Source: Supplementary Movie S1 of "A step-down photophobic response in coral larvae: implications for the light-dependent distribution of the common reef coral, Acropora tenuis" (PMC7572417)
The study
The authors film free-swimming planula larvae of A. tenuis under different light intensities and wavelengths, measure their swimming speed, and use simulations to ask how their behaviour could affect where larvae gather.

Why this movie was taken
It is part of the basic description of how the larvae swim, before the light-change tests. One larva is caged in a thin chamber and viewed close up with a differential interference contrast (DIC) transmitted light microscope. There is no fluorescent marker; the colours are those of the transmitted-light image and do not report a label. The surface carries cilia. Single panel, with part of the larva outside the field. No light change or other treatment is stated for this movie, and the age of the larva is not given. Scale bar 50 µm. A printed clock runs from 00:31:50 to 00:32:05; its format is not explained, so the real duration (15 s or about half a second) and frame interval are unsure.

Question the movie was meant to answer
What do the cilia on the larval surface do, and does the body move, in a larva held in a thin chamber?

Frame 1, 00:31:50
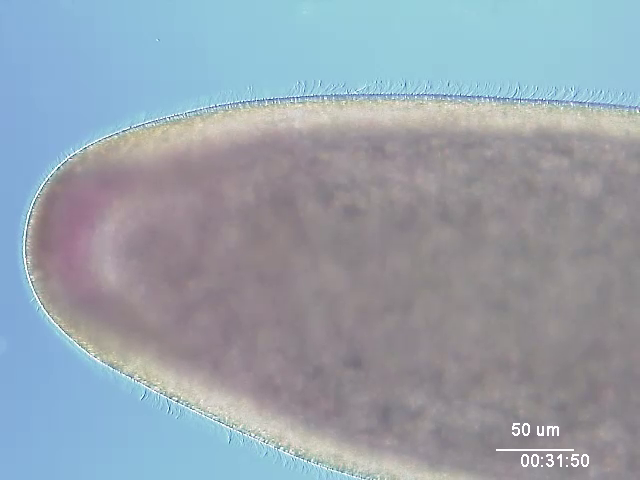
This is the swimming machinery of a coral planula, an elongated larva with no muscular fins or limbs that moves by beating its surface cilia. In cnidarian planulae, the outer ectodermal cells typically carry one cilium each. Dynein motors bend each cilium through a power stroke and a recovery stroke, and neighbours beating slightly out of phase form metachronal waves that drive water along the body. Normally that thrust carries the larva forward, often while it spins about its long axis. Caging the larva restricts travel, so the movie can ask whether the cilia keep beating and whether the body still turns, slides or changes shape.

Here the larva is extended, with a smooth, rounded pole and an intact surface. The ectoderm forms a paler rim roughly 20 µm thick around a dense, granular interior, probably endoderm and lipid-rich yolk reserves. Cilia roughly 10 µm long project from both flanks, leaning and curving to differing degrees, as expected if they are at different beat phases, though one frame cannot prove beating. They are hard to resolve at the pole, perhaps because of focus or motion blur. The tinted crescent beneath this pole may be local pigment or an optical effect. No mouth is evident, so whether this end is oral or aboral remains open.

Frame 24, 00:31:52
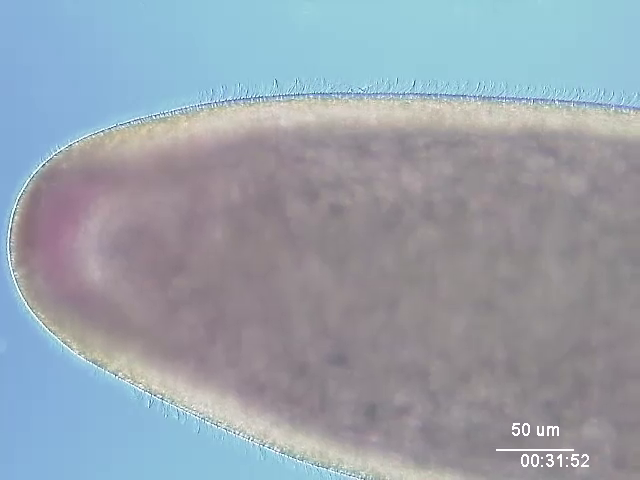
The larva is gliding slowly pole-first, most likely on the thrust of its own cilia; planulae generally swim with the aboral pole leading (PMC3515558), so this end is probably aboral. The tip and the granules deep in the body both advance about 9–10 µm in small, even steps, so the whole visible part is translating and the tip is not simply being stretched out. The granules hardly cross the long axis and the outline keeps its shape, so neither spinning nor contraction is evident.

The cilia do not simply ride along. While their bases move with the surface, the shafts and tips nearly hold their places in the water, so relative to the body they work rearward by roughly 0.8 µm from one image to the next. On one flank, distinct cilia also appear much closer to the pole. Rearward motion of the shafts is what a power stroke would give, but each clock tick carries only seven or eight new images, while cilia of Acropora millepora beat at about 8–10 Hz (PMC13245902). A fast beat could therefore look like a slow march, and neither frequency nor wave direction can be read.

That image rate suits a clock counting seconds, so the larva moves near 5 µm/s, far below the roughly 400 µm/s of free A. millepora larvae (PMC13245902), probably because of chamber drag. Water flow or stage drift could also contribute.

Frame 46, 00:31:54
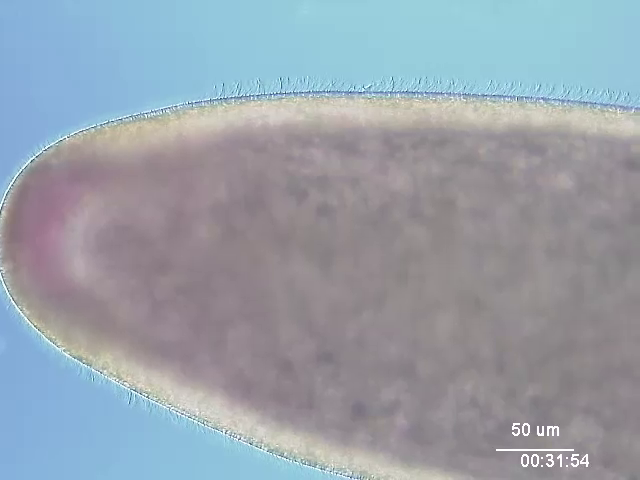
The larva keeps gliding pole-first as one unit, probably still on ciliary thrust. Deep granules and the surface near the pole advance together by roughly 8–9 µm, nearly the pace of the previous interval, and the tip now reaches the edge of the field. Neither the granules nor a small mark on the polar rim shifts appreciably around the long axis, so the larva still shows no clear spin, and its tapered outline shows no clear contraction.

On one flank, distinct cilia appear roughly 40 µm nearer the pole early in the interval, several times the body's advance. Those cilia probably changed posture or beat phase, or came into better view; this is not a tuft travelling forward, and it does not establish wave direction. It does show that part of the bare-looking front carries cilia. Along both flanks the shafts again nearly hold their places, or slip slightly rearward, while their bases move on with the body.

The tinted crescent travels with the pole, about as far as the granules, which argues against a fixed illumination patch but cannot separate pigment from refraction by the curved tissue.

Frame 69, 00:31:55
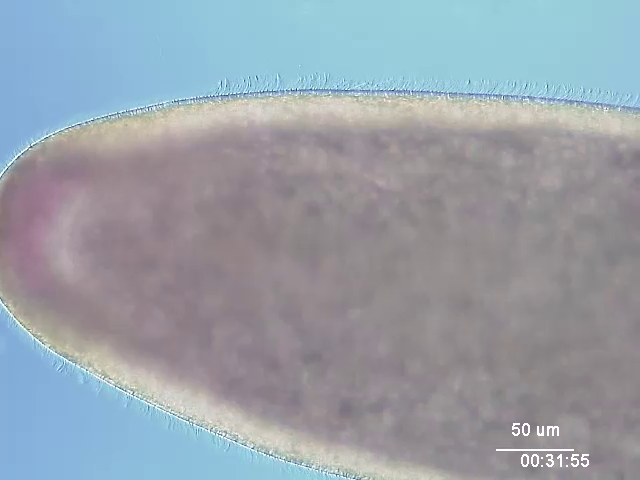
The larva is still gliding pole-first, most likely driven by its cilia, and has now carried its tip out of the field. Granules deep in the body shift by roughly 8 µm along the long axis, with little sideways displacement. The shoulders keep their taper as they slide forward, so I see no contraction, turn or clear spin.

On one flank, more upright groups of cilia stand next to lower-leaning ones, which could reflect local phase coordination but does not demonstrate a metachronal wave. The poleward limit of easily seen cilia on that flank hardly moves while the body slides past it, and many shafts behind the limit also keep their places or slip slightly rearward. So the limit probably follows the fringe's posture or beat phase as well as focus, and the bare-looking front need not lack cilia. On the other flank, cilia reshuffle faster: successive images often barely match, so activity looks different on the two sides or is sampled at a different phase.

The tinted crescent again advances with the tissue, by about the same distance as the granules, leaving pigment and refraction both possible.

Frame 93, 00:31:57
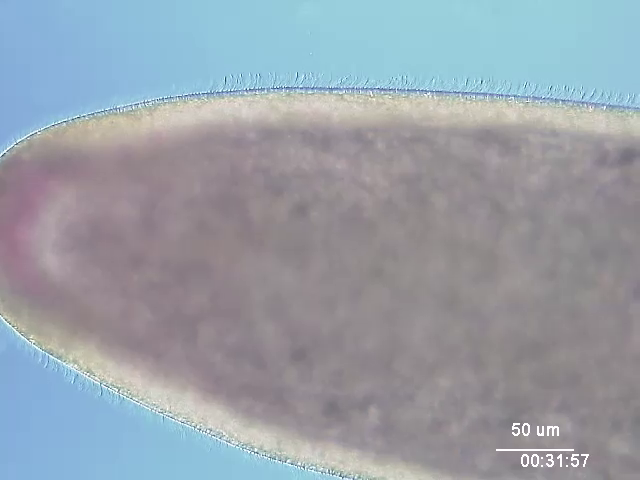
The larva keeps gliding pole-first, with ciliary thrust still the likeliest drive. Deep granules advance by roughly 8–9 µm, a slightly slower pace near 4 µm/s, and new dark granules enter from the rear, so the trunk is following the tip. The narrowing front comes from the pole sliding out of view, not from contraction. Some granules also shift a micrometre or two sideways, but the outline nudges the same way. A slight drift or tilt explains this better than spinning, which the flat chamber may be hindering.

On one flank, the cilia hold their postures unusually steadily for about a second, with many shafts staying in place as their bases pass beneath them. This is not plain arrest, because idle cilia should travel with the body; these still work rearward relative to it. A beat sampled at nearly the same phase each time could produce this, as could shafts held back by the surrounding water or the glass. The poleward limit of distinct cilia belongs to the same nearly standing fringe, so it need not mark where cilia begin.

The tinted crescent keeps its shape and travels with the pole, consistent with a feature of the tissue, though pigment and refraction remain unseparated.

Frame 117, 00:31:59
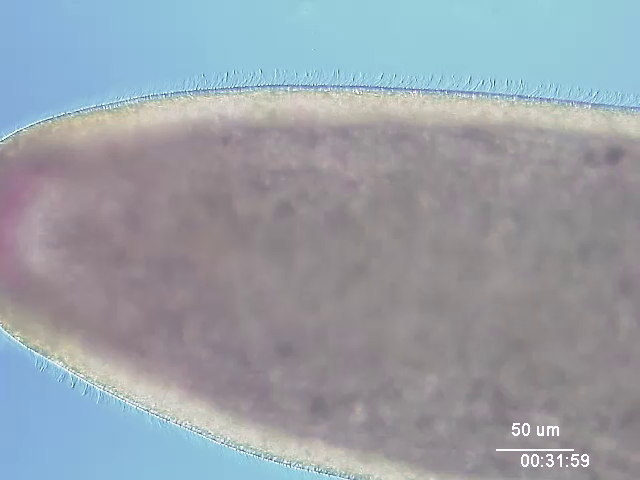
The larva is still gliding pole-first as an almost rigid body, with ciliary thrust the likeliest drive. Dark granules near the front, in mid-body and in a pair toward the rear all advance by about 9–10 µm, slightly more than over the previous interval, and the pair keeps its spacing. This matching travel argues against shortening or stretching of the visible trunk. Sideways shifts remain only a micrometre or two, so any spin is too slight to detect.

Cilia keep changing lean and grouping on both flanks, with several standing more erect near the pole on one side. There the shafts slip rearward more plainly than before, by about 1 µm per image relative to the surface, as a rearward power stroke would look, though sparse sampling could create the same drift. On the opposite flank, the poleward limit of distinct cilia fluctuates and ends farther forward than the tissue has moved. It is therefore not a fixed boundary; beat posture probably sets visibility alongside focus and surface angle.

The tinted crescent again leaves with the pole, advancing about as far as the granules. The glide shows no sign of slowing, although flow or stage drift could still add to it.

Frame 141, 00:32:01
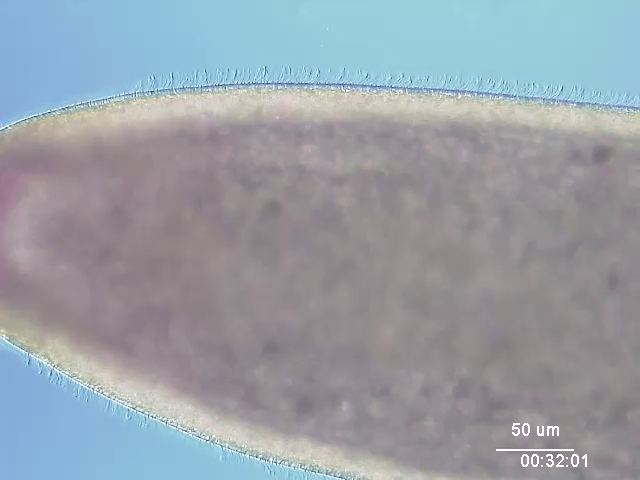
The larva continues its nearly rigid glide, with thrust from its beating cilia still the likeliest cause. Granules in the middle of the trunk, near both flanks and toward the rear all advance pole-first by about 9 µm and keep their spacing, at much the same pace as before. The shoulders widen at the edge of view about as expected from their taper sliding forward, so contraction and clear spin remain absent. The clock's last field now rolls from 59 to 00 after many distinct images, so it most likely counts seconds.

On one flank, upright cilia become distinct roughly 35 µm nearer the pole, about four times the body's advance. Those cilia probably changed posture or beat phase, or came into better view; the jump cannot be read as a travelling wave. It does confirm that this apparently bare shoulder carries cilia. Once visible, they nearly hold their places while the surface moves on beneath them.

The pale inner border of the tinted crescent advances about 8–9 µm, matching the granules. It therefore still behaves like something carried with the pole, whether pigment or an optical effect of the tissue's own curvature.

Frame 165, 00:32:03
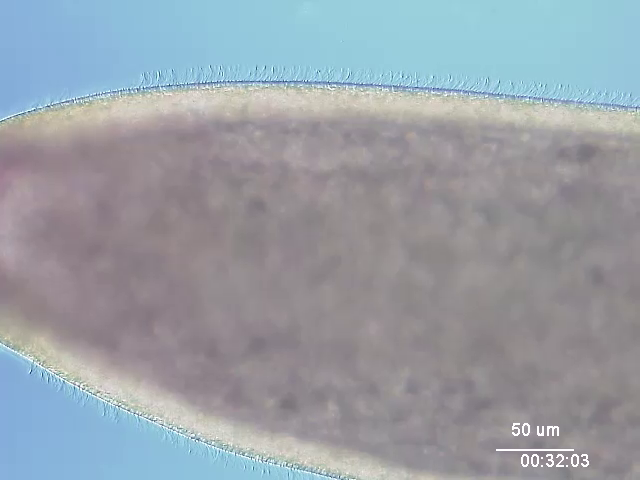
The larva keeps gliding pole-first at the same pace, about 4.5 µm/s, still most likely on ciliary thrust. Granules in mid-body, near one flank and toward the rear all advance by about 9–10 µm, so the visible trunk again moves as a unit without shortening. I find no surge: the unequal displacements between single images average out, as they would with coarse sampling of a steady glide.

One rear granule loses its crisp outline while nearby texture sharpens, and sideways shifts reach only a micrometre or two. That suggests a slight tilt, roll or focus change, still short of a clear spin.

Cilia keep changing curvature and spacing on both flanks, and those along one flank now stand out as a more continuous fringe. The limits of the distinct cilia stay nearly put while tissue passes, and so do many shafts behind them, slipping slightly rearward. The cilia are therefore moving relative to the surface that bears them, and the limit reflects their posture or phase as much as focus. The tinted crescent has almost left view with the pole, leaving its origin unresolved.

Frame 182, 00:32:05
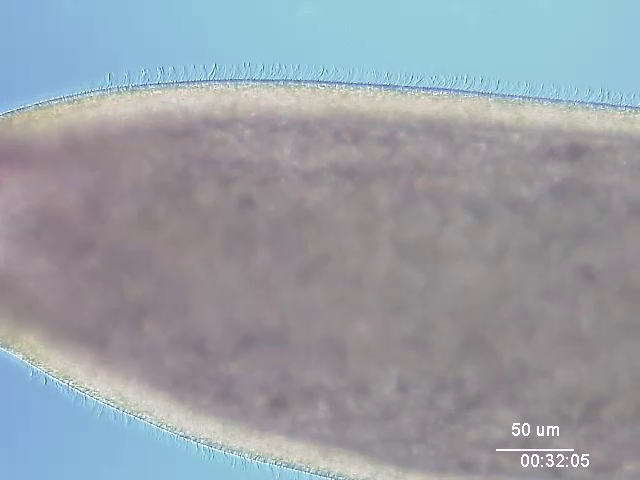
The larva finishes the movie still gliding pole-first as a nearly rigid body, with ciliary thrust the likeliest drive. Granules near both flanks, in mid-body and toward the rear all advance by about 6–7 µm. This interval is shorter than the last, so the pace, near 4.7 µm/s, has not fallen. Sideways shifts stay within a micrometre or two, so I see neither clear spin nor shortening.

On one flank, the poleward limit of distinct cilia holds nearly still for most of the interval, then moves forward by about 20 µm near the end. The newly distinct cilia first show as faint, low-leaning shafts and then stand taller, so they probably changed posture or beat phase, though focus may help; this does not show a travelling wave.

Over the whole movie, the larva has advanced roughly 67 µm, a little over 4 µm/s if the clock counts seconds. Throughout, its cilia work rearward relative to the surface and do not ride passively with it, which favours continued beating. Drag in the thin chamber could explain the slow pace, but flow or stage drift cannot be excluded as contributors.

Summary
The coral planula has motile cilia on its ectoderm whose asymmetric strokes, in other cnidarian larvae, push water backward and drive the body forward. Here, cilia projecting roughly 10 µm line both flanks from 00:31:50 to 00:32:05. Their bases move with the body, but their shafts nearly hold their places in the water or slip rearward, so they work backward relative to the surface by roughly 1 µm from one image to the next. The larva meanwhile glides pole-first, probably aboral end leading. Its tip reaches the edge of view at 00:31:54, and its trunk continues to the end, for a total of roughly 67 µm. Granules along the trunk advance together, so the body translates almost rigidly, without clear shortening or spin; about 10 µm of sideways shift accumulates, slightly more toward the pole, as in a turn of 1–2°. The pace is nearly steady at about 4–5 µm/s. The clock most likely counts seconds, since its last field rolls over at 59 and seven or eight new images share each tick. Ciliary thrust against chamber drag is the likeliest explanation, but flow or stage drift remains possible.

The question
Partly answered. The body clearly moves: the tip passes from inside the field (00:31:50) to its edge (00:31:54), and shared granule travel to 00:32:05 shows that the whole visible trunk follows. The cilia also appear active, because their postures change and the fringe does not travel with the surface that bears it, in every interval on at least one flank. However, cilia of a related Acropora beat at about 8–10 Hz (PMC13245902), so this movie takes about one image per beat. The slow rearward march may be a stroboscopic picture of a much faster beat, and I could not establish beat frequency, wave direction or coordination. Nor does the movie show that cilia cause the glide, because it includes no arrested-cilia control or flow tracer. The unseen rear could behave differently.

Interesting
1. The larva glides without clear spin, although a cut-off aboral tip in the study's companion movie turns by about 100°. The chamber may block rotation and divert or waste part of the thrust. I am fairly confident that any rotation here is slight, but unsure why; gradual changes in granule texture leave room for a slow roll or tilt. Compare chambers of different depth, using surface-bound beads to track rotation and suspended beads to map flow.

2. The cilia's postures look nearly fixed in the water while the body slides past, and the poleward limit of distinct cilia holds and then jumps forward by about 20–40 µm. Beating sampled at nearly the same phase is my preferred explanation, with moderate confidence; tips slowed by contact with the glass or by a change of focus are alternatives. The few distinct cilia at the pole therefore do not show true absence. Test with high-speed imaging at several focal planes, plus acetylated-tubulin staining.

3. A tinted crescent beneath the leading pole travels with it, within about a tenth of the granules' advance. It could be local pigment or refraction by curved tissue. In Acropora palmata, cells carrying one opsin are concentrated in the aboral ectoderm (PMC3515558), but confidence that this crescent is related is very low. Rotate the larva, compare bright-field with DIC, measure absorption spectra and map opsin expression.

